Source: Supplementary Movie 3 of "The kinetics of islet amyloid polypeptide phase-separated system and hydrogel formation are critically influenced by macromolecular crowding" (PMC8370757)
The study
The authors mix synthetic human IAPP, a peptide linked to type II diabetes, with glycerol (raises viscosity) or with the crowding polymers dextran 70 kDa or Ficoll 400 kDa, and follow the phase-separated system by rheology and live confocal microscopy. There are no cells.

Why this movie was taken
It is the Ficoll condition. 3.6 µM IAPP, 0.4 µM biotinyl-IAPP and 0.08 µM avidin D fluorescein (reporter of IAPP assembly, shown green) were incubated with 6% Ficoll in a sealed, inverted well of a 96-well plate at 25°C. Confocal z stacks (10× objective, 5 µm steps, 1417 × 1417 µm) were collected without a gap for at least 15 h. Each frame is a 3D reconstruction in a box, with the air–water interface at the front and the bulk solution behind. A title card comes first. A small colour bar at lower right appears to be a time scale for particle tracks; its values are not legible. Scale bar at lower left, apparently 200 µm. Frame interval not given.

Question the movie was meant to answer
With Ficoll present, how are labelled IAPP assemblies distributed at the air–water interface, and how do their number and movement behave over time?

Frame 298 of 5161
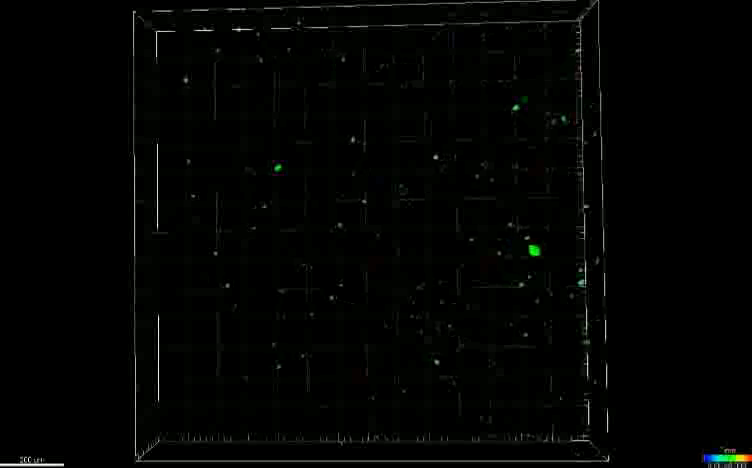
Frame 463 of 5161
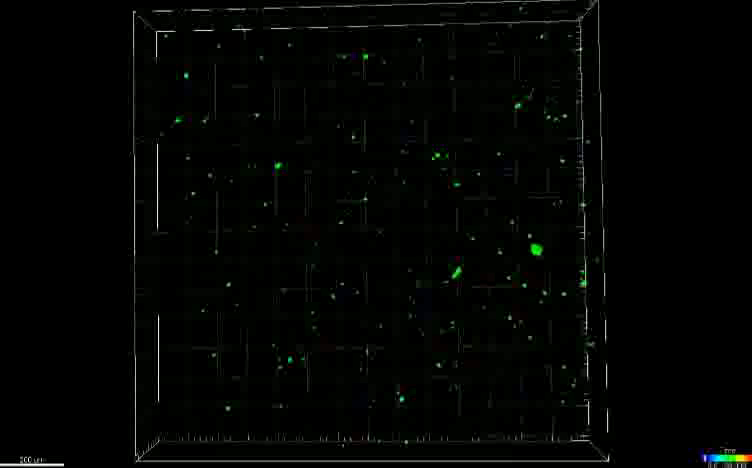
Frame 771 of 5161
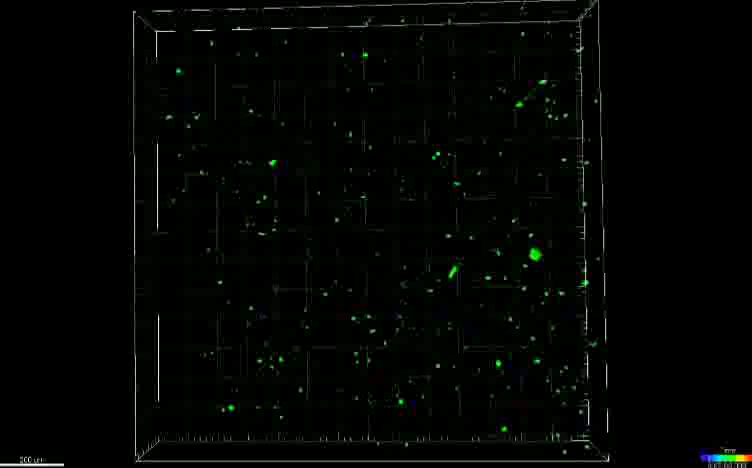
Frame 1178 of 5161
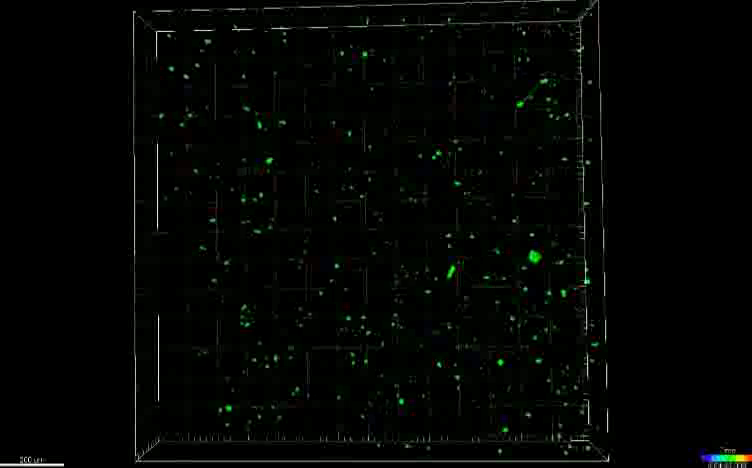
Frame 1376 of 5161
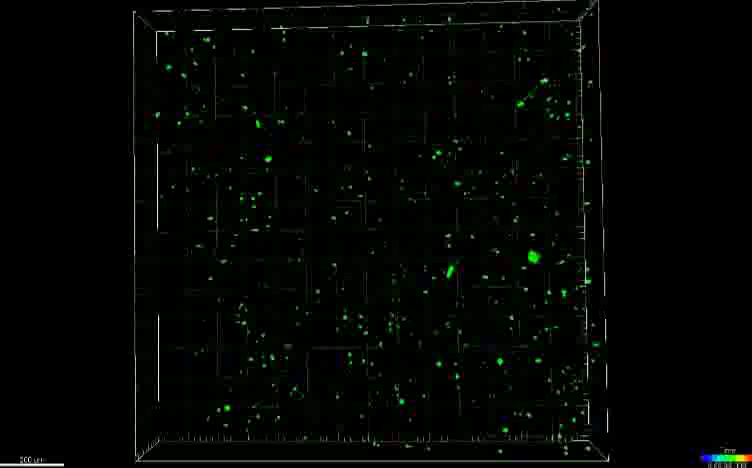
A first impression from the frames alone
Micrometre-scale assemblies arrive preformed, glide one way and stop: docking rather than growth in place. Seen: the largest body is absent at 159 and present near full size at 298. The 44 µm rod slides in over about 110 µm, decelerates and stops by about 451. A fifth to nearly half of the newcomers, depending on the interval, glide tens of micrometres in the same direction before halting, and hardly any come the other way. Settled bodies then drift tens of times more slowly in that same direction. Inference: assemblies seem to form outside the viewed layer, ride a bulk stream and pass from fast liquid into a slow layer. The interface may therefore act as a collector for at least these bodies, not only as a site of nucleation. Buoyancy or sedimentation through a shear gradient near the surface could give similar slowing without adhesion.

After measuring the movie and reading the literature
Peptide clumps drift in, then stop one by one
In a sealed well, about a quarter of the peptide clumps that newly settle in the imaged surface region are first seen gliding one way, mostly already near full brightness, and then halt within minutes, while earlier clumps beside them are almost still.

Two tests that would settle this cannot be run here: depth against speed for each body, because the movie is a projection, and inert beads, because there are none. What follows is transport seen from the front.

A peptide that forms amyloid in type II diabetes assembles near an air-water surface. Do the bright bodies there grow where they sit, or arrive? In the Ficoll movie, 142 of 558 newly settled bodies before frame 2000 had just been gliding, 136 of them left and 2 right. The other 416 showed no detected glide. Searching forwards from track ends gave no glides in 36 before frame 1000 and 4 in 99 afterwards. The direction survives three linking gates, and perspective would push bodies outward on both sides, which is not seen. The rod appears mid-field at frame 406, slides about 110 µm and rests by 451. Gliders halt at about 78% of their final brightness, and 71% of 182 bright births rise faster than any synthetic slow grower, so most bright bodies were assembled before they became visible here.

Two parts of the first report fail. The largest body appears near full size by frame 226 but creeps right. Settled drift is leftward only on the left side.

'Docking' is not shown. Of 101 clean gliders, 39 stop within one sampling step and 62 pass through intermediate speeds; glides also slow before the end. Passage through a shear or viscosity gradient, without adhesion, explains this at least as well. Compression clusters some births at key frames.

One result was not in the first report. Median glide speed is 6.8, 6.7 and 6.3 px per 9 frames in successive windows to frame 1500, then 4.9; the trend is the same with other gates although the absolute value shifts. Settled neighbours within 60 px move 0.05-0.15. The paper says aggregates become progressively immobile as the whole system gels, timed at 3.77 h from average speed. If bodies stop one by one, that average may partly count the stopped ones, which rise from 75 to 382 per frame. This is inference: the paper subtracts mean flow, and the later fall in glide speed fits real gelation too.

Early one-way arrivals recur in all three other movies, but only the Ficoll movie was tested for halting and brightness, and the direction weakens later in glycerol. The source paper reports mobile-then-immobile accumulation and flow fields; I found no separation of arrivals from residents in the figures opened (1, 3, 4, 5, 8, S4). The group's earlier paper was not readable, so novelty is provisional. A current delivering particles to a surface is ordinary; the value is a caution about reading gelation from mean speed.

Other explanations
1. Sinking or rising through a shear or viscosity gradient without adhesion. For: the rod and 62/101 gliders pass through intermediate speeds and glides slow early on. Against: 39/101 stop within one 96 s sample, too coarse to exclude it. Not excluded; about 55% as the stopping mechanism, compatible with the best explanation. The plate is upside down, and the text does not make the sign of gravity at the interface clear.
2. Growth in place. Against: 71% of 182 bright births rise within 5 kept frames versus 0% of synthetic slow growers. For: 11% rise slowly; faint births and pre-arrival growth are untested. About 5% for bright gliders.
3. Perspective artefact. Box edges diverge from back to front, predicting left motion at left and right motion at right; gliders go left in all thirds (21, 50, 71 gliders; 0, 1, 1 rightward). <3%.
4. Compression. Key-frame excess of births (19% vs 6%) distorts birth times and frozen blocks exaggerate stopping; it cannot make a 110 µm rod path that persists across the key frame. <5% as whole cause.
5. Field-wide movement from gelation outside the view (the paper's account of late motion). Fits the slow left-side drift; does not fit isolated fast newcomers beside near-still neighbours.

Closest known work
PMC8370757 (opened, source; nearest): same accumulation, mobile-then-immobile change and flow fields. Left as new: newcomers measured separately from residents, their one-way direction, brightness on arrival, and individual rather than collective halting.
PMC4989184 (opened, passages): IAPP gels in bulk and at the interface after monomer adsorption; no arrival of micrometre bodies found.
PMC9953743 (search abstract only): fibrils assembling into gel clusters versus sheets.
Group's earlier phase-separation paper (Pytowski 2020 as recalled; presumably ref 29): tried as PMC7275713, not in the open collection; may contain this observation.
PMC3296044 (Jean 2012): not open. Trigg 2013: seen only in a reference list.

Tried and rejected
Chance linking (forward control; three gates). Perspective. Key frames as sole cause. The aligned mean-speed cliff as proof of abrupt docking (made partly by the gate). Glides after frame 2000: few (34/384, then 6/280) and too faint to trust. The shared leftward direction in all four movies as one instrument current: suggestive only, because display orientation differs between movie and figure.

